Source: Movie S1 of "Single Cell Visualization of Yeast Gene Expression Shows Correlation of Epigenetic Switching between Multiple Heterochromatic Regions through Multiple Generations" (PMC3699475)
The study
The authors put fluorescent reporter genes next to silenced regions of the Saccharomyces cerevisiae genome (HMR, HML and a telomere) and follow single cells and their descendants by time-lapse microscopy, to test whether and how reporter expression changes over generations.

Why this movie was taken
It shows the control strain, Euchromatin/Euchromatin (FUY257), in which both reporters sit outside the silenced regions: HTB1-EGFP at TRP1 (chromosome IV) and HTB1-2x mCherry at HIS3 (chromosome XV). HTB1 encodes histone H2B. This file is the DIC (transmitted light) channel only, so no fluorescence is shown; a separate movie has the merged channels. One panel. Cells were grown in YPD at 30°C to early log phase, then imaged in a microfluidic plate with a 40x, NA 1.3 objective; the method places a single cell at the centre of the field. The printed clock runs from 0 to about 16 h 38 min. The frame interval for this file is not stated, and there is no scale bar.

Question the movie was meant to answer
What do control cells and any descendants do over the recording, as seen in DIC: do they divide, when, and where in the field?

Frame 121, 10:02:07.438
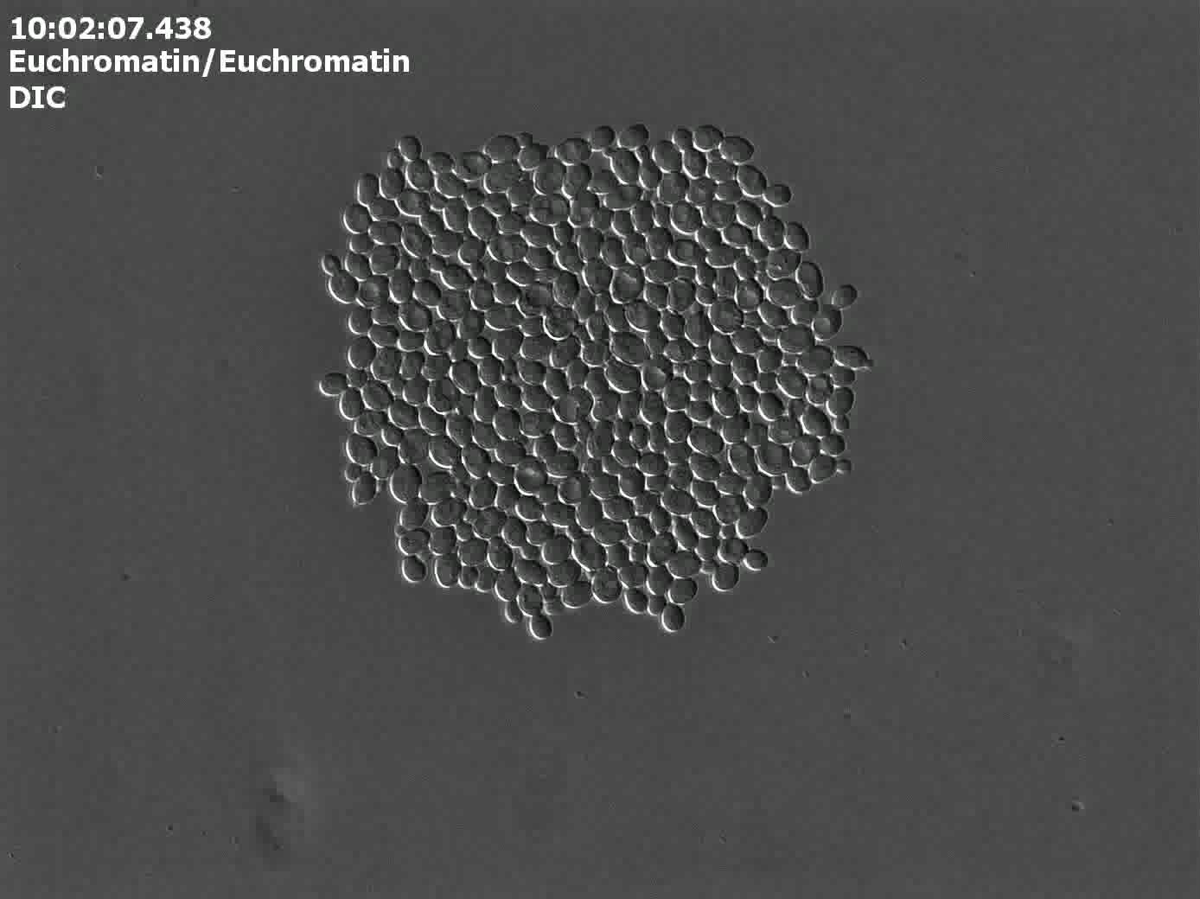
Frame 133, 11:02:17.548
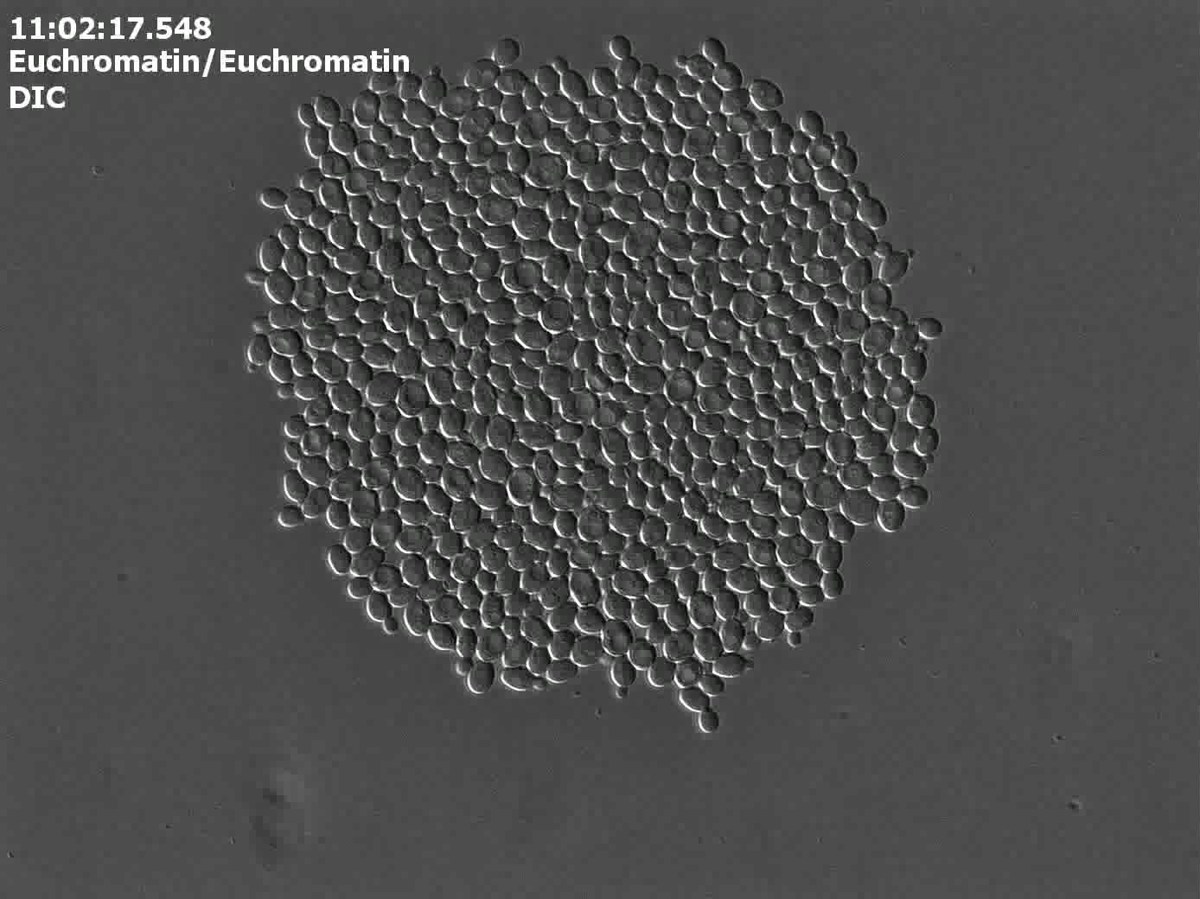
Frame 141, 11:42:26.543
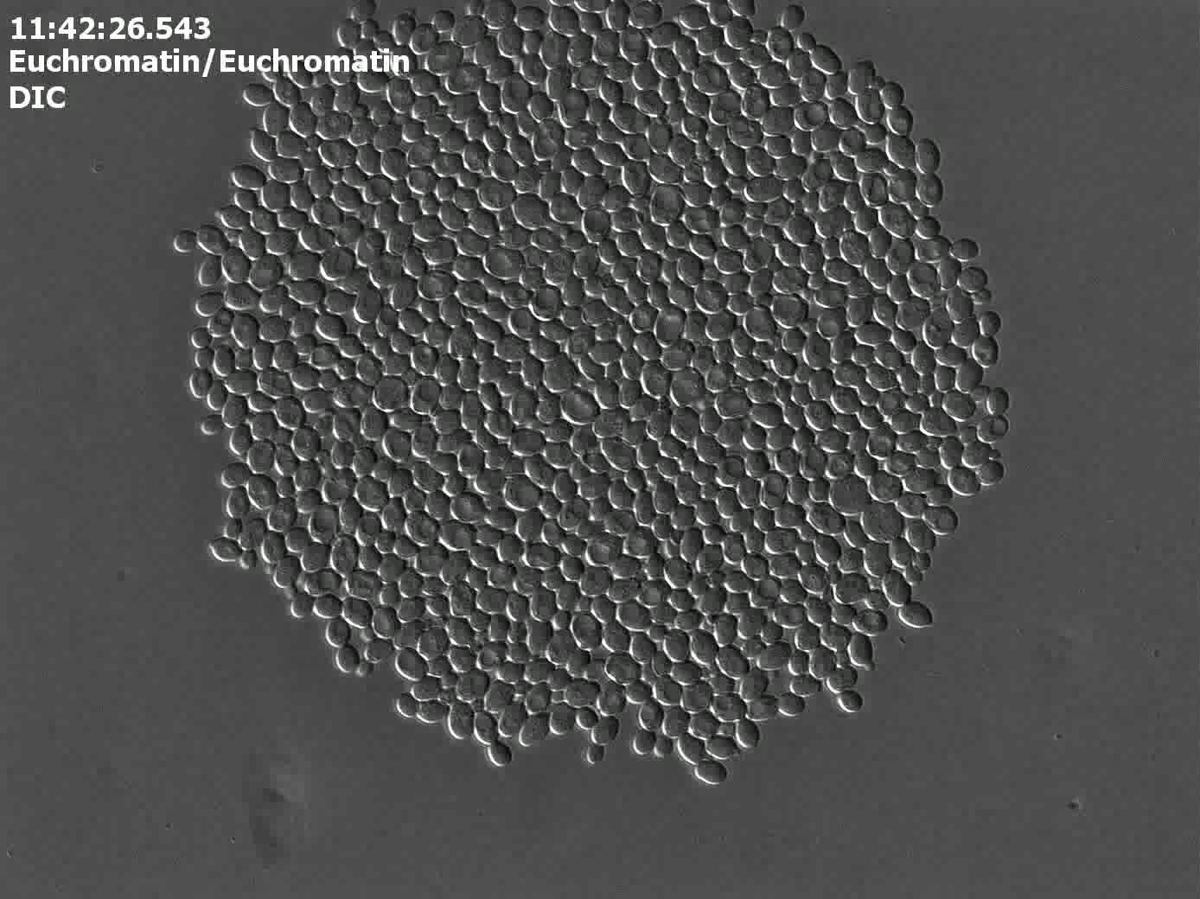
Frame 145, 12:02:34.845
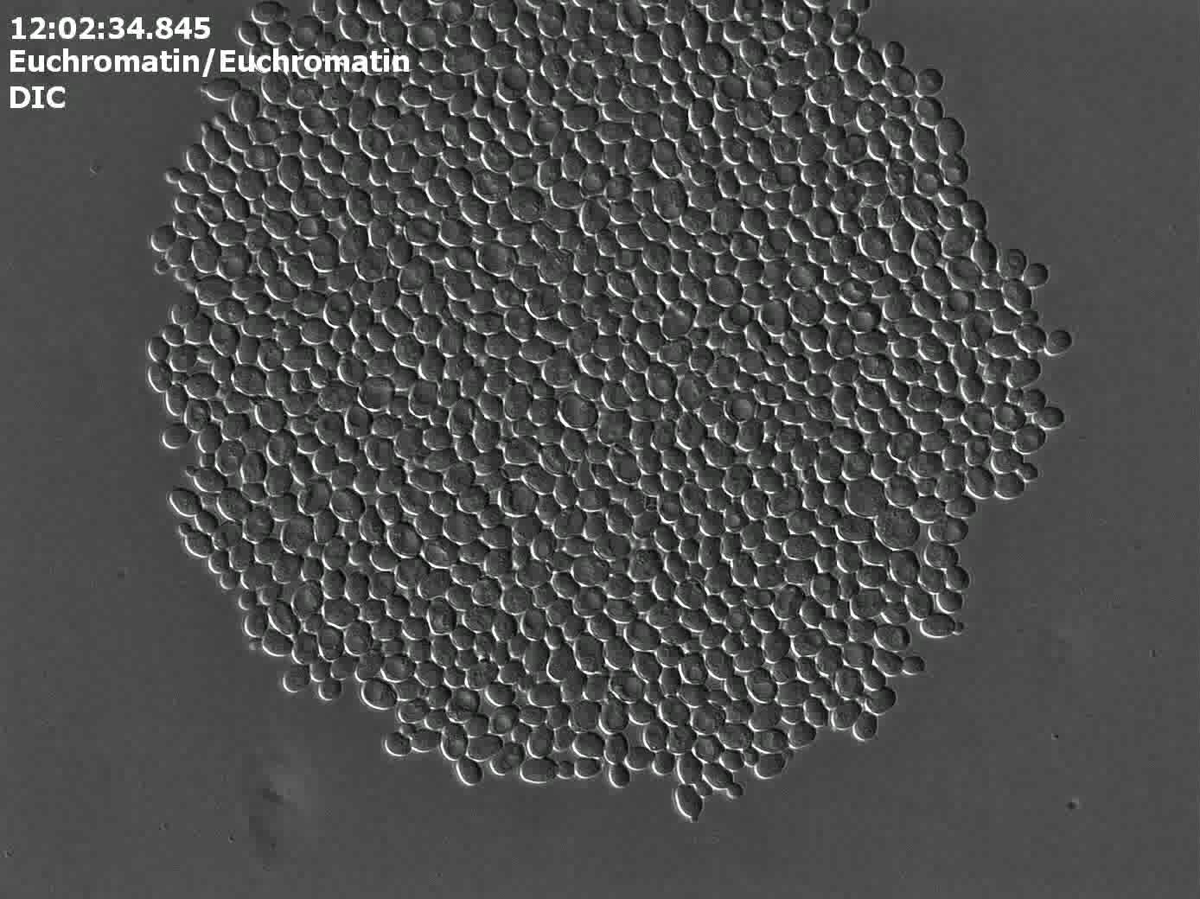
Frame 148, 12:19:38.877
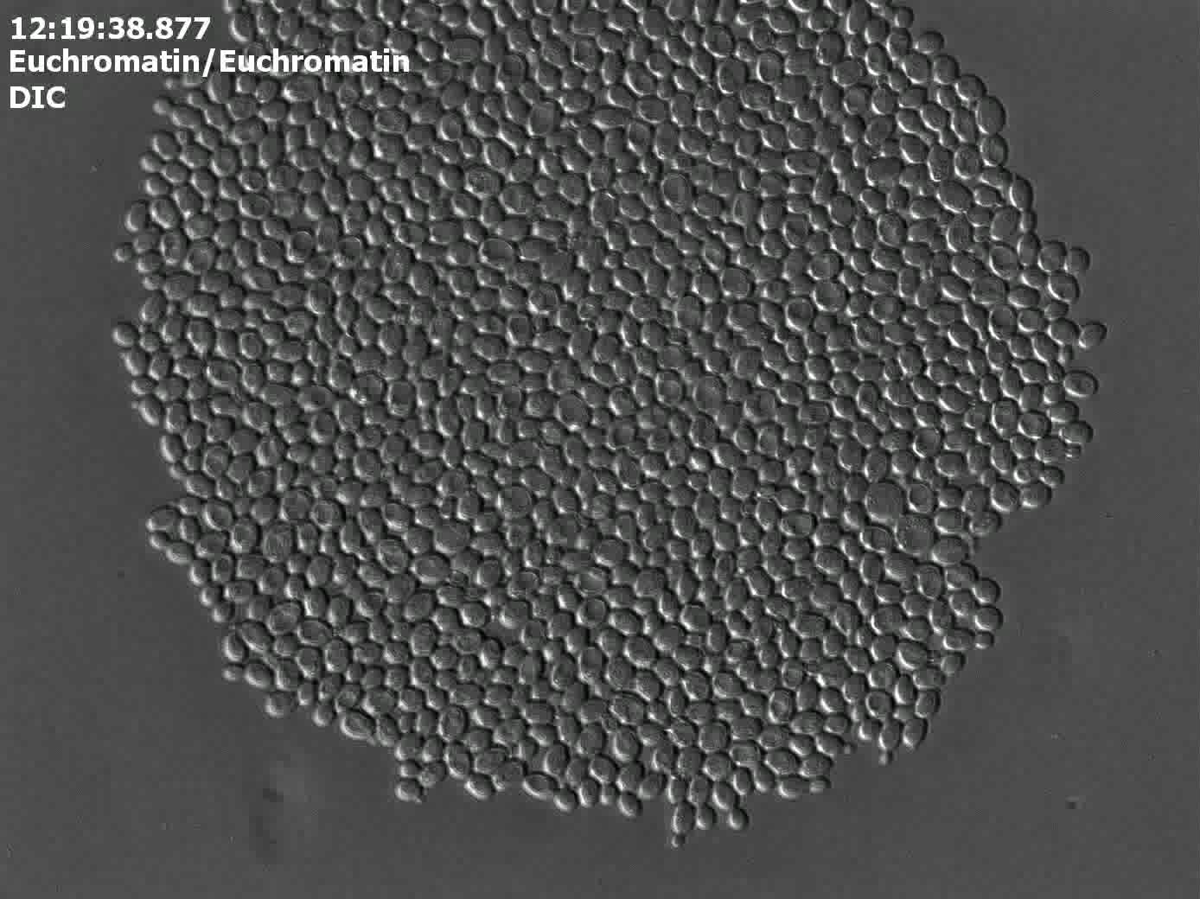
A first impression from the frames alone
One large-budded cell stalls for more than five hours while its neighbours keep dividing. Seen in frames: a large rim cell starts a bud at about 9:37 (frame 116). The bud matches its parent by about 11:42, and the pair stays joined and oversized at least until 15:08, while surrounding tissue doubles about every 75 to 80 minutes. From the companion movie as recorded in the notes: one undivided H2B-labelled nucleus from 11:22 to 14:43. Established knowledge: DNA-damage and spindle checkpoints arrest yeast with a large bud while mass still rises. Inference: this is a spontaneous arrest at or before nuclear division in an otherwise healthy control clone. The cause (DNA break, spindle defect, entangled or dicentric chromosomes, imaging phototoxicity) is not shown. One such cell also affects the pedigree analysis, because its reporter signal would keep accumulating without dilution by division.

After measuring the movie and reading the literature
Newborn yeast cell stalls mid-division and swells
In one healthy control colony, 1 newborn yeast cell made a bud but did not visibly finish dividing for at least five and a half hours; most of its DNA-marking signal sat in the bud with a thin tail reaching back into the mother, while both halves kept growing.

What cannot be tested comes first: these files hold no spindle, DNA-damage, envelope or septum marker and no field without excitation light. The event can be confirmed; its cause cannot.

The event is 1 cell in 1 control clone. Frame-by-frame views show a large rim cell begin a bud at frame 116 (09:37) and the pair stay joined through frame 182 (15:08) before leaving the field. That is at least 5 h 31 min, while the clone doubled about every 83 min earlier in that period. Mother grew from 34 to about 51 px across and bud from 26 to 48 px, with one small dip in the mother.

I add its history. The cell was itself a bud at 07:47 and received a nucleus between 08:41 and 09:22. It is a newborn on its first bud, so its own ageing is excluded.

The reader's 'one undivided nucleus' needs narrowing. The H2B signal straddles the neck at 10:02; in 7 of 7 later images to 14:43 the main mass is on the bud side, with H2B reaching into the mother, faint at first, a clear tail from 12:42. The mass becomes about five times the median nuclear area, but saturation prevents reading this as histone content.

The broad class, arrest before nuclear division is complete, is about 80% likely. Cells depleted of Cdc20 show the same shape, and DNA-damage arrest is reported to look similar. One result speaks against a simple version: such cells move chromatin between mother and bud every 5-15 min, whereas here it was always seen bud-sided. This leaves one-sided or failed anaphase at about 35%, resembling missegregation known mainly from old mothers.

Among 2 other fields, S3 has 1 similar pair; S4, a weak test, has none found. The S3 pair keeps more H2B in the mother and at 16:03 has a bright nucleus in each body, probably a late division. So the two cases may not share a cause, and I give no frequency.

Figures 2, 3, 4 and S1 and Table S1 were opened. None marks the pair. The reader's point about biasing the pedigree is not supported: Figure 4 uses an EGFP/mCherry ratio, and the Figure 5 caption lists no control tree.

What is left as new is one untreated newborn doing this. It is a real, well-documented event of a known kind.

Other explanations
1. Genome-level missegregation or failed anaphase with an unresolved bridge: about 35%, counted inside the 80% above. For: bud-sided mass in 7 of 7 images; published look-alike. Against: the published events are mainly in old mothers; no spindle-pole marker here.
2. Two separate adherent cells: under 5%. Bud emergence was seen and a chromatin tail crosses the neck; but cytokinesis itself is not imaged.
3. Different cells linked by mistake: under 2%.
4. Light damage as trigger: 15-25%, overlapping with the arrest class; untestable. Clone still doubles every 83 min.
5. Extra fluorescent H2B as trigger: possible, untested; the strain carries HTB1-EGFP and HTB1-2x mCherry insertions.
6. Nutrient limitation: under 3%.
7. Ageing of the cell itself: under 2% (newborn, first bud).
8. Error in the previous mitosis: about 10%. The cell's own mother has a dimmer, orange nucleus at 09:22-10:02, but orange nuclei also occur elsewhere, and its later fate was ambiguous.

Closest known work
Nearest opened: PMC5365125 (passages). Cdc20-depleted and cdc13-1 cells: large bud, chromatin mass in the bud, narrow tail in the mother, for hours. Same: picture and duration. Differs: imposed arrest and frequent transits.
PMC6850777 (opened, passages): genome-level missegregation with Htb2-mCherry, most chromatin in the daughter, resolving in minutes, hours or never; rare in young cells, raised by zeocin, reduced in rad9. Differs: mostly aged mothers.
PMC4503340 (opened, passages): single lineages; long G2/M arrests without telomerase; no mortality in telomerase-positive lineages; spontaneous death in rad51 and pol32 mutants.
Abstract only, not opened: PMC11630823 (one break arrests 12-15 h), PMC3280967 (chromosome XII nondisjunction), PMC6386581 (overgrowth of arrested yeast), PMC7718758 (light slows yeast growth).
Left as new: only that 1 untreated newborn on its first bud did this in a control clone.

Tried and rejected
Arrest frequency from a large-nucleus threshold: finds the target and S3 case but also merged or blurred nuclei and loses cells to saturation; none given. It found no object above 4x median in S2 at 11:22 or from 14:43 on, although the target pair is there at 11:22 and 14:43, so it is insensitive. Other large cells in S1 (frames 165-192) have ordinary-sized nuclei. Fate of the cell's mother: ambiguous. Outlines failed at frame 137 and for the bud at 169. Chromosome loss by colour ratio: not done, merge clipped.

